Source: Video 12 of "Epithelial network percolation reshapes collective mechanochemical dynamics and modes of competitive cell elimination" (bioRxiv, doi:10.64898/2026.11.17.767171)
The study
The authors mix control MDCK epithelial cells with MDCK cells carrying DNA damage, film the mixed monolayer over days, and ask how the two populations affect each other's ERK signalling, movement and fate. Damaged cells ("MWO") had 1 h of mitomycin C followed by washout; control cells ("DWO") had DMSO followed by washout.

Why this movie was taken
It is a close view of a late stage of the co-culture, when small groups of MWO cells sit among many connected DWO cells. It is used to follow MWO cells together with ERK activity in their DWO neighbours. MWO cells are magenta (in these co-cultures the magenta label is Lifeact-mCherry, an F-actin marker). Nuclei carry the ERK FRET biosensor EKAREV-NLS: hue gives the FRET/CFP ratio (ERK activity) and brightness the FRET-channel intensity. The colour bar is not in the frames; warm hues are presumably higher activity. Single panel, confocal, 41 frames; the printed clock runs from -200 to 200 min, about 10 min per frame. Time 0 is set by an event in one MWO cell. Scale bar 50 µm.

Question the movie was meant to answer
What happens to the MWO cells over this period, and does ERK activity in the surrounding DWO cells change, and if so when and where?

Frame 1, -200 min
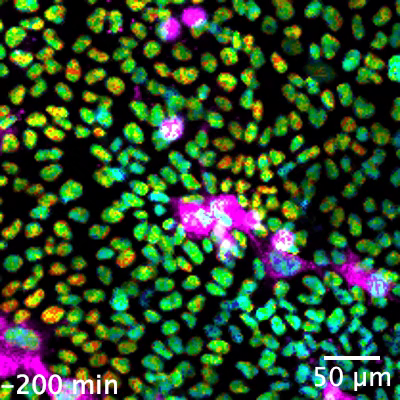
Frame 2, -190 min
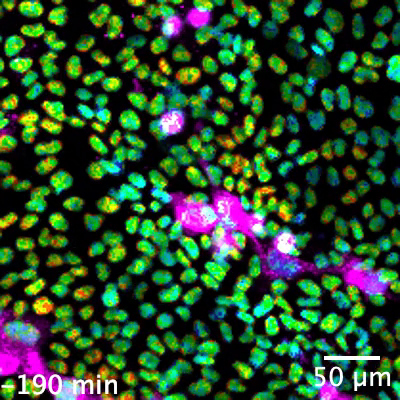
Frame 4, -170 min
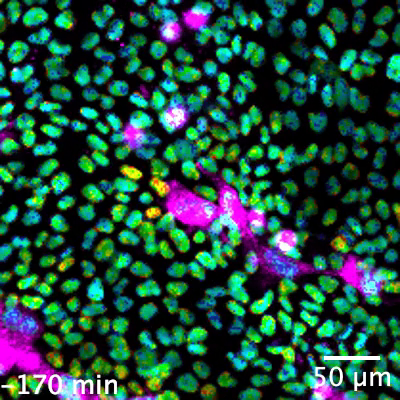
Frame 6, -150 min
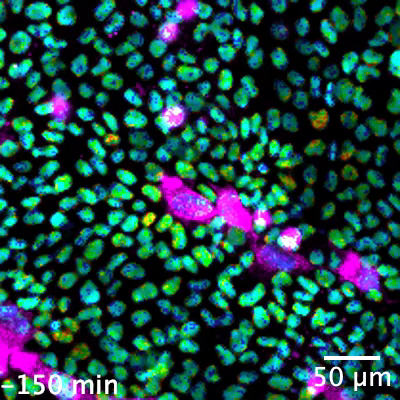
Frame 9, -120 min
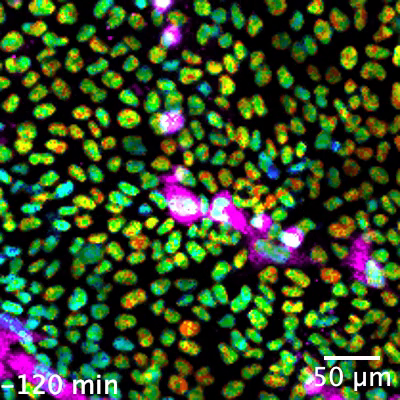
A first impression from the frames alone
The DWO sheet fires near-synchronous ERK pulses about every two hours, always entering from the right. The frames show three full pulses, reaching the right side at about -130, -10 and 100-110 min. The opening frames look like the tail of a fourth, at the phase expected about 50 min after onset. Nearly every DWO cell takes part, the left lags each time, and decay roughly follows arrival order. The apparent front crosses more than 100 µm in 10 min, which is much faster than the ligand relay cited in the notes. Inference: this is either a fast trigger wave or a stable phase gradient among cells with their own roughly 2 h rhythm, where no signal has to travel at that speed. The constant direction and interval over 400 min are not explained by the background. A periodic change in the chamber (medium, temperature, illumination) with a spatial gradient remains possible.

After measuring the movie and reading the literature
Healthy cell sheet pulses ERK every two hours
In this one field, a third of a millimetre wide, nearly all healthy cells switched the growth signal ERK on together three times, about two hours apart, with the right side some ten minutes ahead each time; the paper already plots this shared rhythm, and its wide-field movie shows that such a view can be a small window on a much larger pattern.

What is untested comes first. Nothing here distinguishes a relayed wave from a phase gradient, and a chamber cycle cannot be excluded in this field itself. The evidence is one field with three full pulses, read from display hue because raw ratios were unavailable.

The observation is real. ERK hue swings strongly in all three pulses in 358 of 364 overlapping blocks, and the first frames are the decay of a fourth. Half-rise times of -125, -7 and +107 min give two intervals of about 118 min. The right third leads the left by about 10 min in 3 of 3 pulses and in 17 of 17 row bands each time. This is an apparent 22-28 um/min, but the lag equals one frame. Plane fits explain only a third to a half of the onset pattern and 17-42% of the decay, so decay following arrival order is weak. Flat mask area and brightness argue against focus loss or bleaching.

The wide-field Video 6 offers the best explanation. It is quiet before the healthy network connects and rhythmic afterwards, at 92 then 113 min. Patches of about 350 um are nearly in phase (0.93) while the 1.8-mm field is not (0.34), with a median phase speed of 21 um/min. Direction persisted in 81 of 100 non-independent comparisons and reversed in 10; only 12 of 25 windows stayed nearly constant. Constant direction over three pulses in one small window is therefore unsurprising, not a rule. The out-of-phase regions argue against a chamber cycle by analogy.

It did not repeat as field-wide synchrony in the Day-2 panels, the damaged-cell culture or the large island, and Fig. 2J' shows out-of-step cells in that island. The finding should not be extended to healthy sheets in general.

The paper reports post-percolation oscillations of about 100 min and plots 200 local cells in near-vertical bands. Speed and direction were not found there. The main finding is thus already in its source.

One caution for the movie's purpose: the rise described as preceding rounding is one beat of a continuing rhythm. Fig. 6F shows only that beat, while Fig. 6H shows an earlier high. Rounding may be gated by the rhythm, but this needs comparison with random phases, which was not done.

Damaged-cell nuclei also appeared to follow the pulses, but these are few cells scored by eye under magenta, and the one measured cell departs from the sheet at -170 and 30 min. This is a lead only.

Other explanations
1) Chamber or medium cycle with a spatial gradient (about 10%). For: regular interval, 358 of 364 blocks. Against, by analogy only: Video 6 regions are out of phase at the same clock time (coherence 0.34) and the rhythm begins only after percolation; Video 1 panels are uncorrelated (r -0.22 to 0.17). Not tested in Video 12.
2) Trigger wave from an off-frame source (about 12%). For: right side first in 3 of 3 pulses. Against: fast, nearly vertical front and regular interval. Not excluded.
3) Display, focus or bleaching artefact (about 3%). Against: flat mask area and brightness, half-field boundaries at -10 and 110 min, MWO nuclei changing less than neighbouring DWO nuclei.
4) The MWO rounding at time 0 causes the pulse (below 3%). Against: 2 further full pulses without that event, and the time-0 pulse starts at the right edge before the marked cell. Other MWO events near the other pulses were not scored.

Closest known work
Nearest opened: the source preprint itself, which reports the rhythm and plots the local synchrony. Left as new: only a rough apparent speed and the repeated right-to-left order, in one field, with similar behaviour in its Video 6. PMC8548211 (opened): directional ERK waves from leader cells in migrating MDCK, suppressed when four EGFR ligands are lost; same cell line and sensor type, but driven from a free edge; no numerical speed in the passages read. PMC7892579 (opened): model of ERK waves in wound healing; mentions waves periodically generated from the wound edge; no bulk synchrony in the passages read. PMC9499537 (search opening only): ERK waves induced by apoptotic cells in colon monolayers. Probably closer but not opened: Boocock 2021, Hino 2020, Boocock 2023 (refs 30, 31, 41; seen as citations). From memory, MDCK wave speeds are a few um/min; not verified.

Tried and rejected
Locating this field inside Video 6 by actin pattern failed (best correlation 0.36). MWO area did not clearly pulse with ERK (r 0.17 central, 0.40 right-edge). Whole-panel means in Video 1 gave no shared clock. Hue spectra for Videos 1, 2 and 4 gave weak or edge-of-range peaks; even the DWO solo panel, which the paper plots as pulsing, had pairwise correlation only 0.04, so this metric tests field-wide synchrony, not local waves. Video 4 viewed directly: small patches only, sampled every 40 min. Central magenta green-channel means were confounded by mask changes and dropped. Activity that appears to circle the Video 6 field at 820-970 min was not quantified and is not claimed.

